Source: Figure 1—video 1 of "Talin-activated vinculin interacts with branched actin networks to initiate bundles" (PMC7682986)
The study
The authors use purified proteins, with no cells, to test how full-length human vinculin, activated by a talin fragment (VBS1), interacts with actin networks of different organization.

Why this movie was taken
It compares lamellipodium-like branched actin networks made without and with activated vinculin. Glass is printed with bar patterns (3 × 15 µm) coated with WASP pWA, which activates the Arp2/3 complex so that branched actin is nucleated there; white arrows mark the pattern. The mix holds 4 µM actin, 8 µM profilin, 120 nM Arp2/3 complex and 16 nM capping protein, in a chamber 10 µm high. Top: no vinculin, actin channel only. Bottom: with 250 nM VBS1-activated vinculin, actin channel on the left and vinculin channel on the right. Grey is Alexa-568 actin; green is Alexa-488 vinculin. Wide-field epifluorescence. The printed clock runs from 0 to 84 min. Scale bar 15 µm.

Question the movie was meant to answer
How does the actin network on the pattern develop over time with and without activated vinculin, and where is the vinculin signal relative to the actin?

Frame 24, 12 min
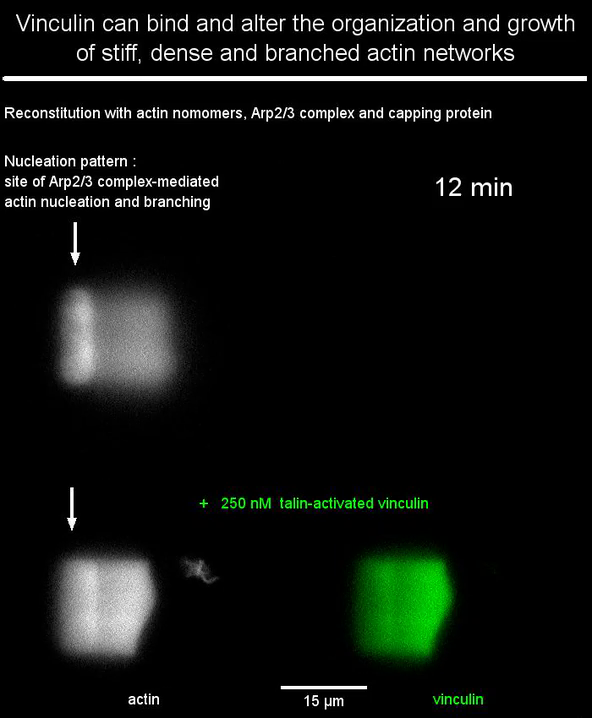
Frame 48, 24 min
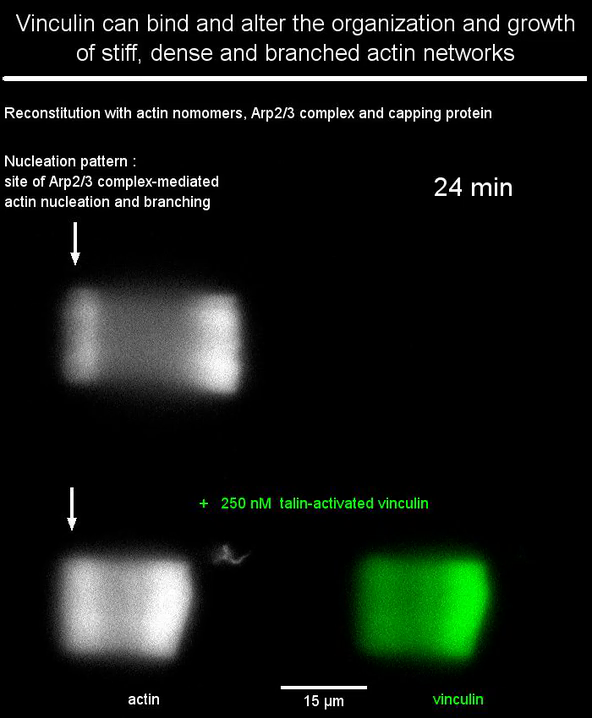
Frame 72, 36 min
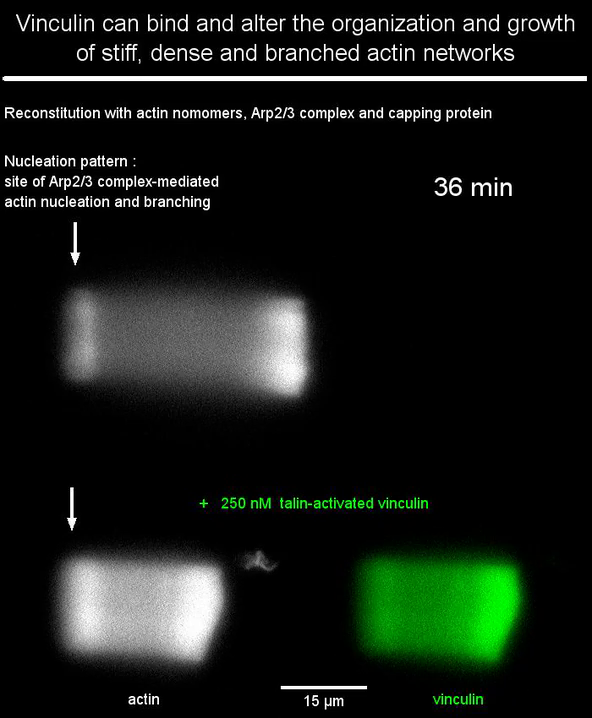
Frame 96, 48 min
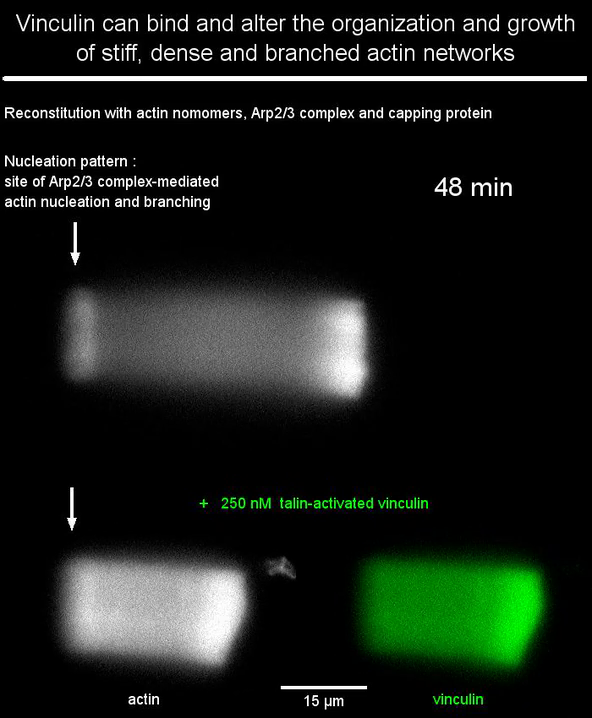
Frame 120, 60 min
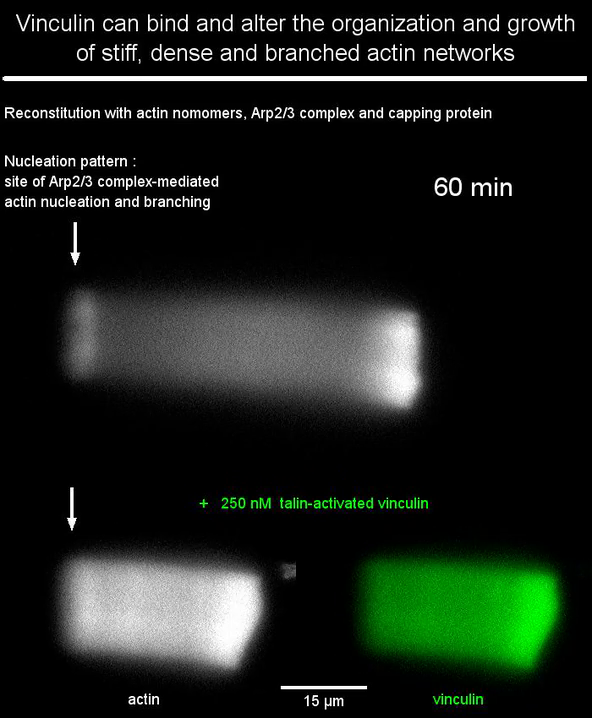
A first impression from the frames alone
The first-built end keeps a vinculin-rich state that later-built network never reaches. Seen: vinculin is weak at the stripe, gains relative to actin over the first 10 to 15 min after network leaves it, then levels off. The far end stays richer and travels as a block for more than an hour. Age alone does not explain this, because middle network older than 30 min does not catch up. Inference: the first network may have bound vinculin while more was free, may have a different architecture (less capped, longer or denser filaments), or may hold nearly irreversible, cooperative vinculin crosslinks. The sheet would then record its assembly history as vinculin content.

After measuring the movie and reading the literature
Oldest actin holds most vinculin; later actin less
In the one growing sheet of purified actin that was filmed, the first-built part gained the most vinculin per actin and later-built parts settled at lower levels; a shrinking supply of free vinculin with slow release may explain it, but a built-in difference in the network fits as well.

What could not be tested comes first. The movie does not show free vinculin, and no exchange or late-addition experiment exists for these sheets. The birth-time result rests on one network of one. The cause is therefore inferred.

A branched actin sheet grows from a printed stripe, so distance from its far edge is a clock: the far end was built first. I followed the vinculin/actin ratio in this material frame over 29 real time points. The observation holds. Network leaves the stripe at about 0.6-0.8, gains for 10-20 min, then levels off, at a level set by birth time: about 0.97 for material born at 5 min, 0.83 at 13 min, 0.74 at 24 min and 0.68 at 46 min, all at age 30 min. All ten zones are in order. It is a gradient with a dense actin block on its end, and that block also forms without vinculin. Display scaling, illumination, registration and clipping are not the main cause.

'Never reaches' is too strong. The gap between end and middle narrows from 0.20 at 36 min to 0.13-0.14 at 72-84 min, although the last end value is clipped and a small signal drift could produce part of this.

Of the reader's three causes, I favour more free vinculin early on, with slow release added (about 50%). One exchange time of about an hour and a falling supply fit every zone; constant supply, age alone and distance alone do not. But the stripe ratio hardly falls (0.63 to 0.60), which depletion does not predict, and a fixed difference in the early network with slow relaxation fits slightly better. Saturable trapping is only a little worse. These data cannot choose.

The source plots the end state. Its Fig 1C ratio rises about 20% toward the far end in averages of 25 networks at both vinculin doses, while the text calls the distribution homogeneous. Its Fig 1E shows the ratio flat with density at 250 nM, which speaks against density as the cause. The time course by birth is not in the passages read.

The nearest known work is PMC6417862, in the same assay: cofilin uptake along material paths slows with starting time because the sheet depletes it. What remains new is the vinculin case, with a plateau for each birth time, in one network. Photobleaching end and middle, or adding differently labelled vinculin at 40 min, would separate slow exchange from fixed architecture, and would show whether the apparent Kd of Fig 1D was measured at equilibrium.

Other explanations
1. Fixed difference in the early network: architecture, accessible sites or density (about 27%). For: as above, it fits as well or slightly better when slow relaxation is allowed; the end is also a dense block without vinculin. Against: V/A declines smoothly beyond the dense block; Fig 1E ratio is flat over actin density at 250 nM; Fig 2D, in rings without capping protein, shows lower ratio in denser network, the opposite direction.
2. Nearly irreversible or cooperative trapping (about 10%). For: a saturable irreversible form fits to 0.0212. Against: the oldest zones lose V/A after their plateau; unsaturated filling fits worse. A trapped fraction is not excluded.
3. Measurement effect (about 10%). Scaling, registration, illumination and clipping tested and rejected as the main cause. Fixed plateaus with an overall signal drift of -0.1%/min fit to 0.0180, so bleaching of vinculin could cause some or all of the late decline at the end. Drift in labelled-actin incorporation was not testable.
4. Better access at the free end (about 3%). Against: equally exposed side edges rise only 0.00-0.06.

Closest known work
Nearest: PMC6417862 (opened), the same patterned-sheet assay. ADF/cofilin was followed along material paths from different starting times; its binding rate fell with starting time, and local depletion with slow unbinding explained it. Same: assay, measurement, birth-time dependence, proposed mechanism. Different: protein; linear initial uptake rather than a plateau per birth time. What is left as new: the same kind of birth-time dependence for activated vinculin, with a plateau, in one network.
PMC5608943 (opened): actin monomer depletion around the same sheets; no side-binding protein.
PMC10152149 (opened by keyword): limiting components in microwells; no vinculin or binding gradient found.
PMC7148320 (search result only): growth-depletion feedback in dense actin networks.
PMC7682986 (source, opened): plots the end-state gradient, does not discuss it.

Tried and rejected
Rejected: age alone, distance alone, constant pool, unsaturated irreversible filling; misregistration, illumination, display offset and clipping as the main cause; edge access. Tried and NOT rejected: fixed birth-time plateaus with or without slow relaxation, saturable irreversible filling, overall signal drift. The optimiser returned a negative value for one rate entered as its absolute value in some fits; magnitudes are quoted. Ring movies cannot test it. Searches for vinculin residence time and crosslinker gradients gave no direct match in titles and openings. I opened the source figure and text in the first block, before the material-coordinate measurement, so the reading was not blind.

